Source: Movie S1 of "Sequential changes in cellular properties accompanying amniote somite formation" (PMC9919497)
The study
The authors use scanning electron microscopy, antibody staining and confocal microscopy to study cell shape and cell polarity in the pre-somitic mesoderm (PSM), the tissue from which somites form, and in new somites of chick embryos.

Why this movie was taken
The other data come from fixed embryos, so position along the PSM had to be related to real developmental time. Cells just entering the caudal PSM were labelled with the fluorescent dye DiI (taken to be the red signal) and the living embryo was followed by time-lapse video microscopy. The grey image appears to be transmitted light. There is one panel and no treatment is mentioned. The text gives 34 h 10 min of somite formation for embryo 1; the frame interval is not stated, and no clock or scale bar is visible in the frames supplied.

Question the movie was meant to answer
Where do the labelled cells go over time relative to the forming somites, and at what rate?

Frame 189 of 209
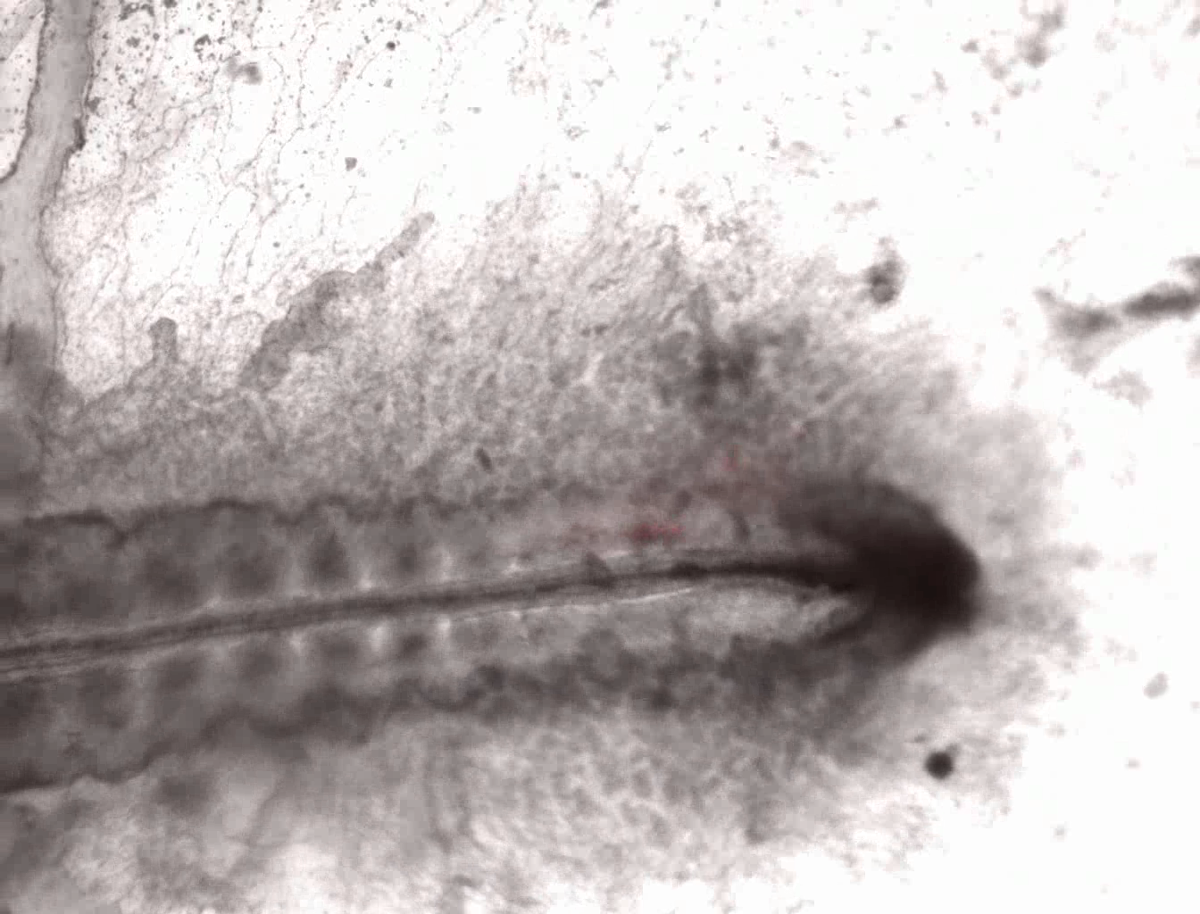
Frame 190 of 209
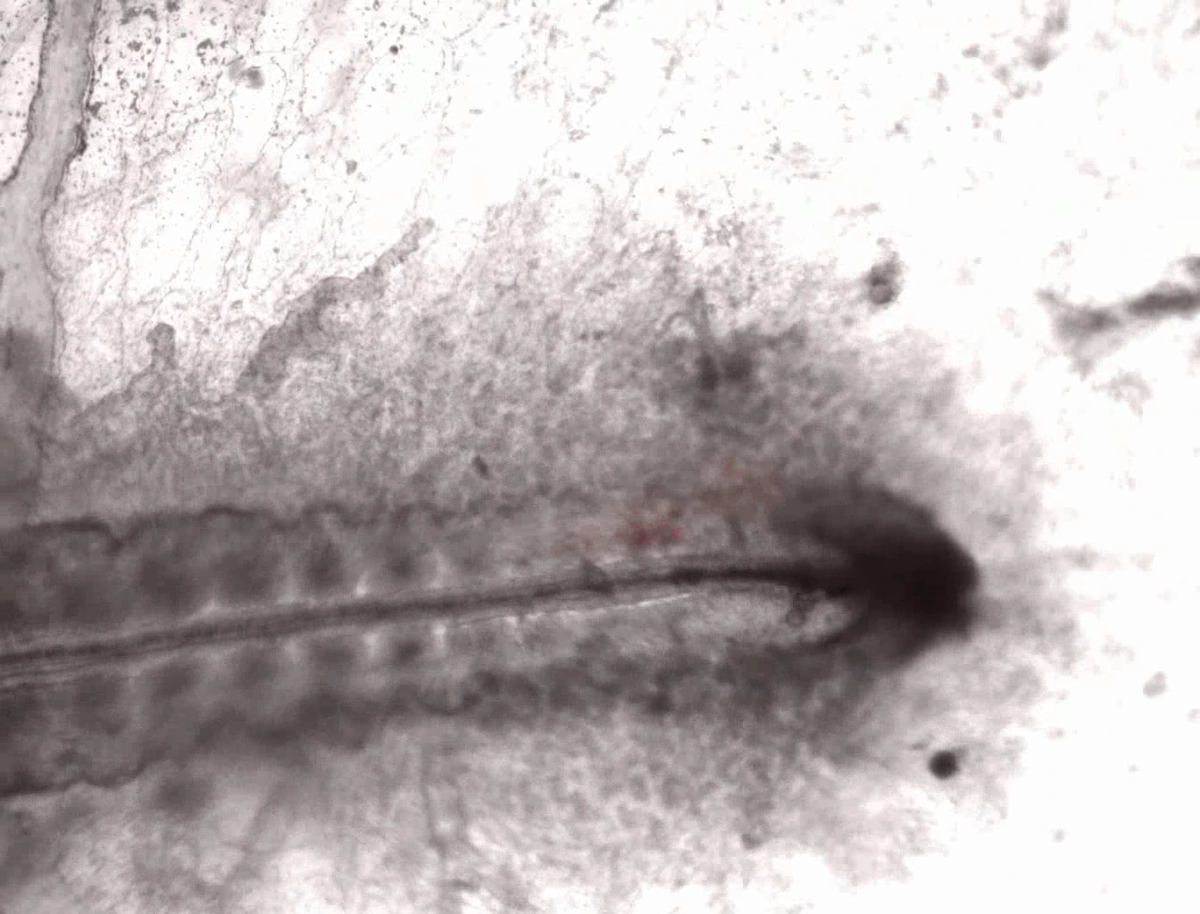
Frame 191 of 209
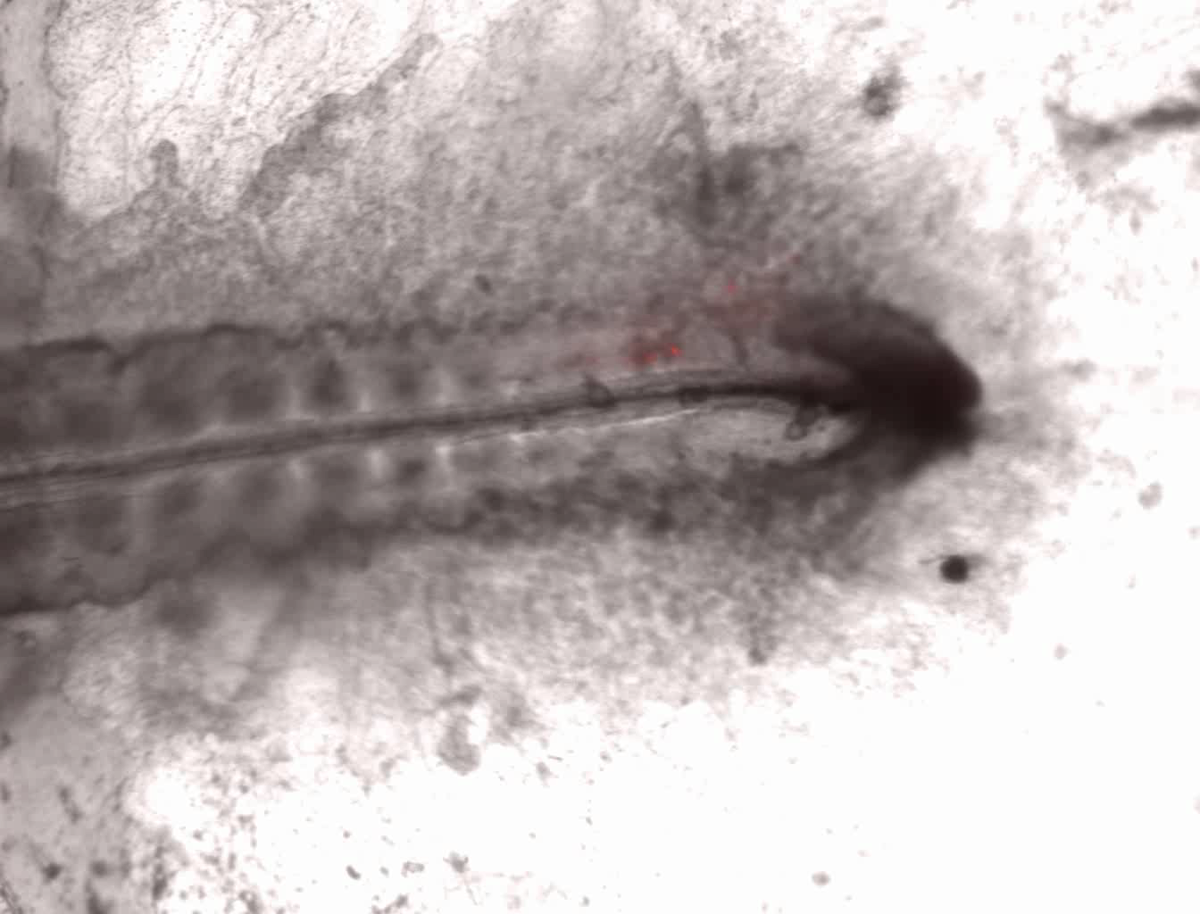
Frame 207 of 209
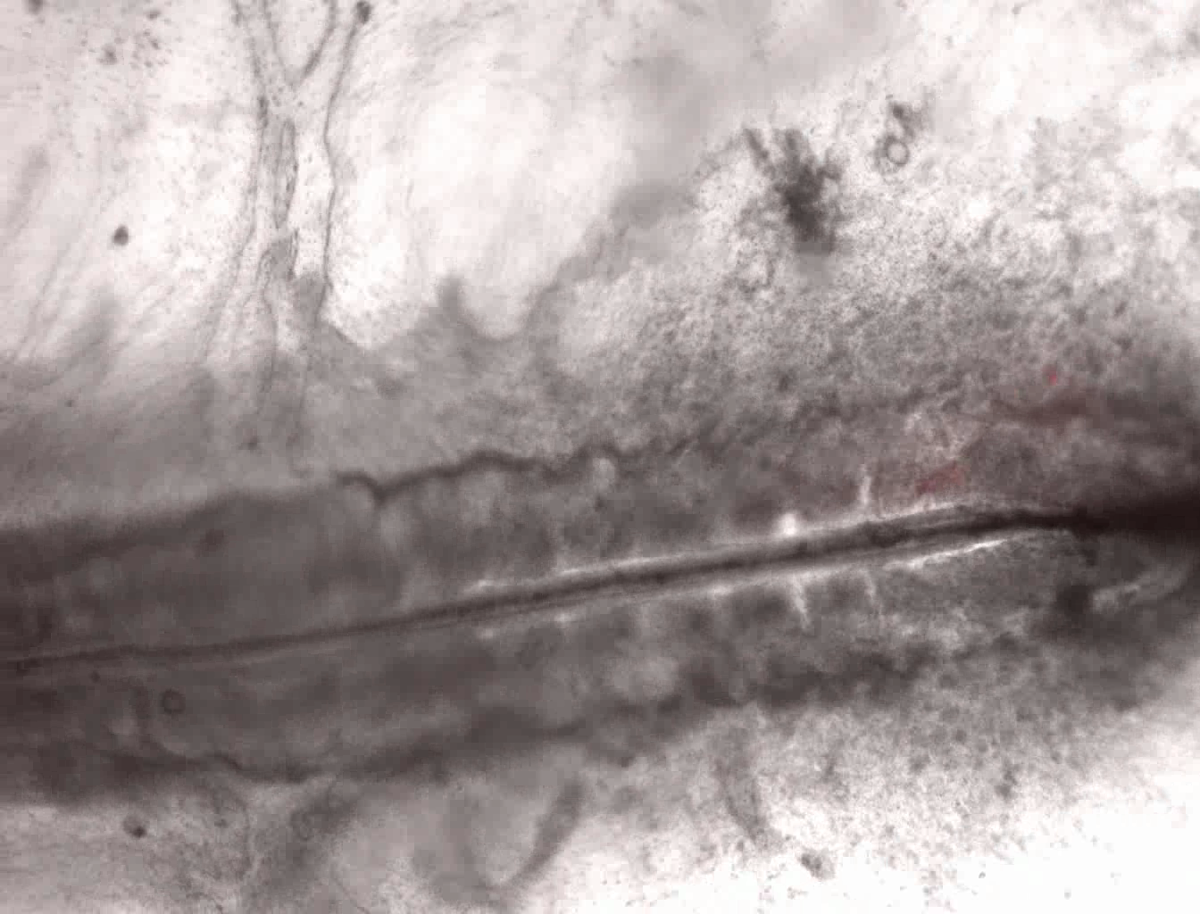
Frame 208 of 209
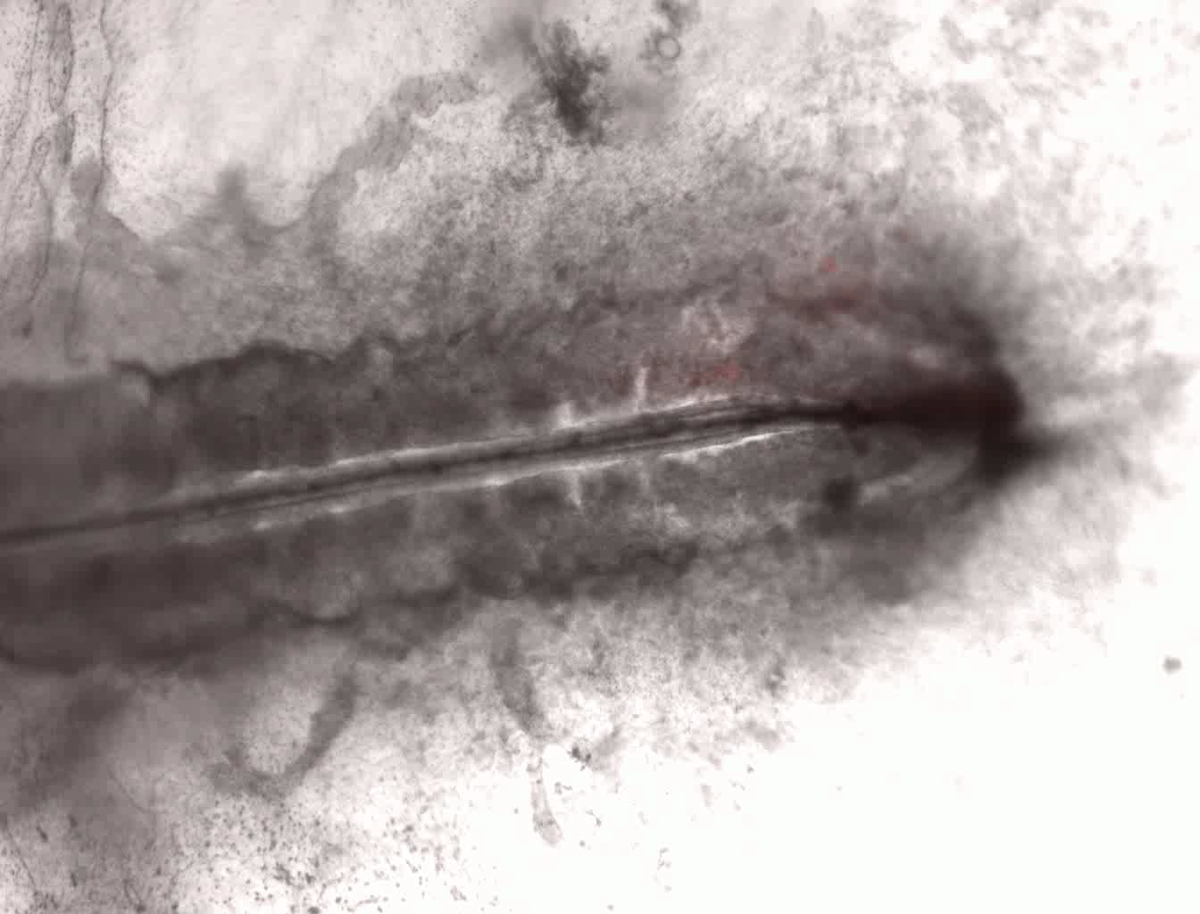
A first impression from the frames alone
A lateral or surface layer slides over the axis late in the movie while the labelled PSM stays put. Three landmarks shift coherently against the axis. On the labelled side, a dark clump and a small round particle move away from the midline (clump roughly 50 to 115 contact-sheet units from frame 179 to 208) and rostrally. The clump goes from slightly caudal of the DiI cluster to two or more block lengths rostral of it, mostly after frame 197. On the opposite side, a dark round particle moves toward the midline (about 100 to 25 units, frames 161 to 197). The cluster-to-tip distance and the cluster's distance from a broad rostrolateral vessel-like channel barely change. This is differential sliding, not stage drift. The shared sideways sense could be a roll of the trunk (early torsion), an asymmetric fold of the body wall, or tension release in a culture membrane. The notes mention only a slight flex at frame 209. Distances are rough estimates.

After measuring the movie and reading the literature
Chick embryo drifts past specks that lag behind
In both filmed chick embryos, specks shift across the body because the body itself moves while the specks lag or stay still, so the specks do not show a layer of the embryo sliding over its axis.

What cannot be tested comes first: each frame has one focal plane, so the surface carrying the specks is unknown, and the cause of the movement is untested.

The reported shift is real for 3 of 3 named particles. In axis coordinates from frame 162 to 209 the clump goes from 104 to 340 px off the midline, the ring from 204 to 366, and the dark particle on the other side from 378 to 106; all three also move 136-192 px rostrally over the last nine frames. Three stage recentrings do not explain it.

The reading of a tissue layer sliding over the axis is mostly turned round by the raw movement. Between 162 and 190, without recentring, the dark particle and an unnamed light particle nearly stand still, while tail tip, labelled cells and vessels on both sides travel 118-159 px. A vessel sprout stays 289-302 px from the axis throughout. After subtracting the trunk's rigid motion, tissue at the clump's site shifts 3 px sideways while the clump shifts 92. So two of three named particles, clump and dark, clearly part from the tissue beneath.

The ring does not pass this test: it shifts 62 px where the local caudal-lateral patches shift 42. The caudal-lateral tissue itself lags the trunk in a graded way, and a scratch out there moves much like ring and clump. Thus a modest lag of the periphery, in the direction the first reader saw, is present. Three small specks nearer the axis move with the embryo.

Embryo 2 gives 1 of 1. A speck passes from 228 px on one side of the midline to 35 px on the other. In a run without recentring it stays within 10 px in the image while the neighbouring axis moves 69 px and a somite 47.

Trunk roll is not supported: half-width asymmetry is small and does not grow after 190. Known posterior endoderm flow is tailward, against the late rostral shift.

The paper's passages, Figs 5 and 6 and supplement section 9 measure only within-embryo lengths; Fig. 5e shows the specks without comment. The nearest paper opened, PMC9490332, states that only edge cells adhere to the vitelline membrane, so gliding past debris is expected.

Best reading, about 72%: these embryos glide past loose debris, a culture artefact. It warns against using specks as reference points, and claims nothing beyond these two embryos.

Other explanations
1. The ring, and perhaps the clump, ride on peripheral or ventral tissue that lags the trunk: about 18%. For: similar speeds of ring, clump and scratch; graded tissue lag. Against: tissue imaged at the clump's site follows the trunk to 3 px. It does not explain the still dark particle or the S2 speck.
2. Trunk roll/early torsion: about 4%. Trunk half-widths labelled/other: 133/140, 124/143, 140/156, 139/156 at 162, 190, 203, 209. A small asymmetry, already present by 190, with no later increase while the particles shift most. A small early roll is not excluded.
3. Asymmetric body-wall fold: about 3%; no fold seen travelling with the particles, by eye only.
4. Stage drift, recentring, scaling, focus: about 3%. Recentrings are discrete; the relative shift occurs between them.
Membrane tension release is a possible cause of the glide, not testable here.

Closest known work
Nearest opened: PMC9490332 (passages) states that edge cells are the only cells adhering to the vitelline membrane. Same: it makes free glide of the embryo proper expected. Differs: no trunk drift past debris in the passages read. Left as new: only the measured size of the glide in two cultured embryos.
PMC10241863 (passages): membrane tension affects posterior axis convergence; no sideways glide in those passages.
PMC10690059 (passages): posterior endoderm moves tailward, outpacing elongation; the late particle shift is rostral, the opposite way.
PMC13547755 (abstract opening only): blastoderm border adhesion to the membrane.
Nothing closer found in searches.

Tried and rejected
Automatic tracks of tip, vessel fork and light particle failed after about 203. The dark particle's track jumps once before 161, so 162-190 is used. First S2 speck tracker lost the target, replaced by a check and, independently, a check. Flow grid 191-205 too sparse (68 patches). Patches beyond 320 px on the dark particle's side in a check (142 px) sit on the particle itself, so are not tissue. S2 background patches move with the embryo where trackable (dy 56-59, one with NCC 0.46), so no still S2 background was found besides the speck. A lower-right blob in S1 moved (-1,+24) with NCC 0.36, unusable.

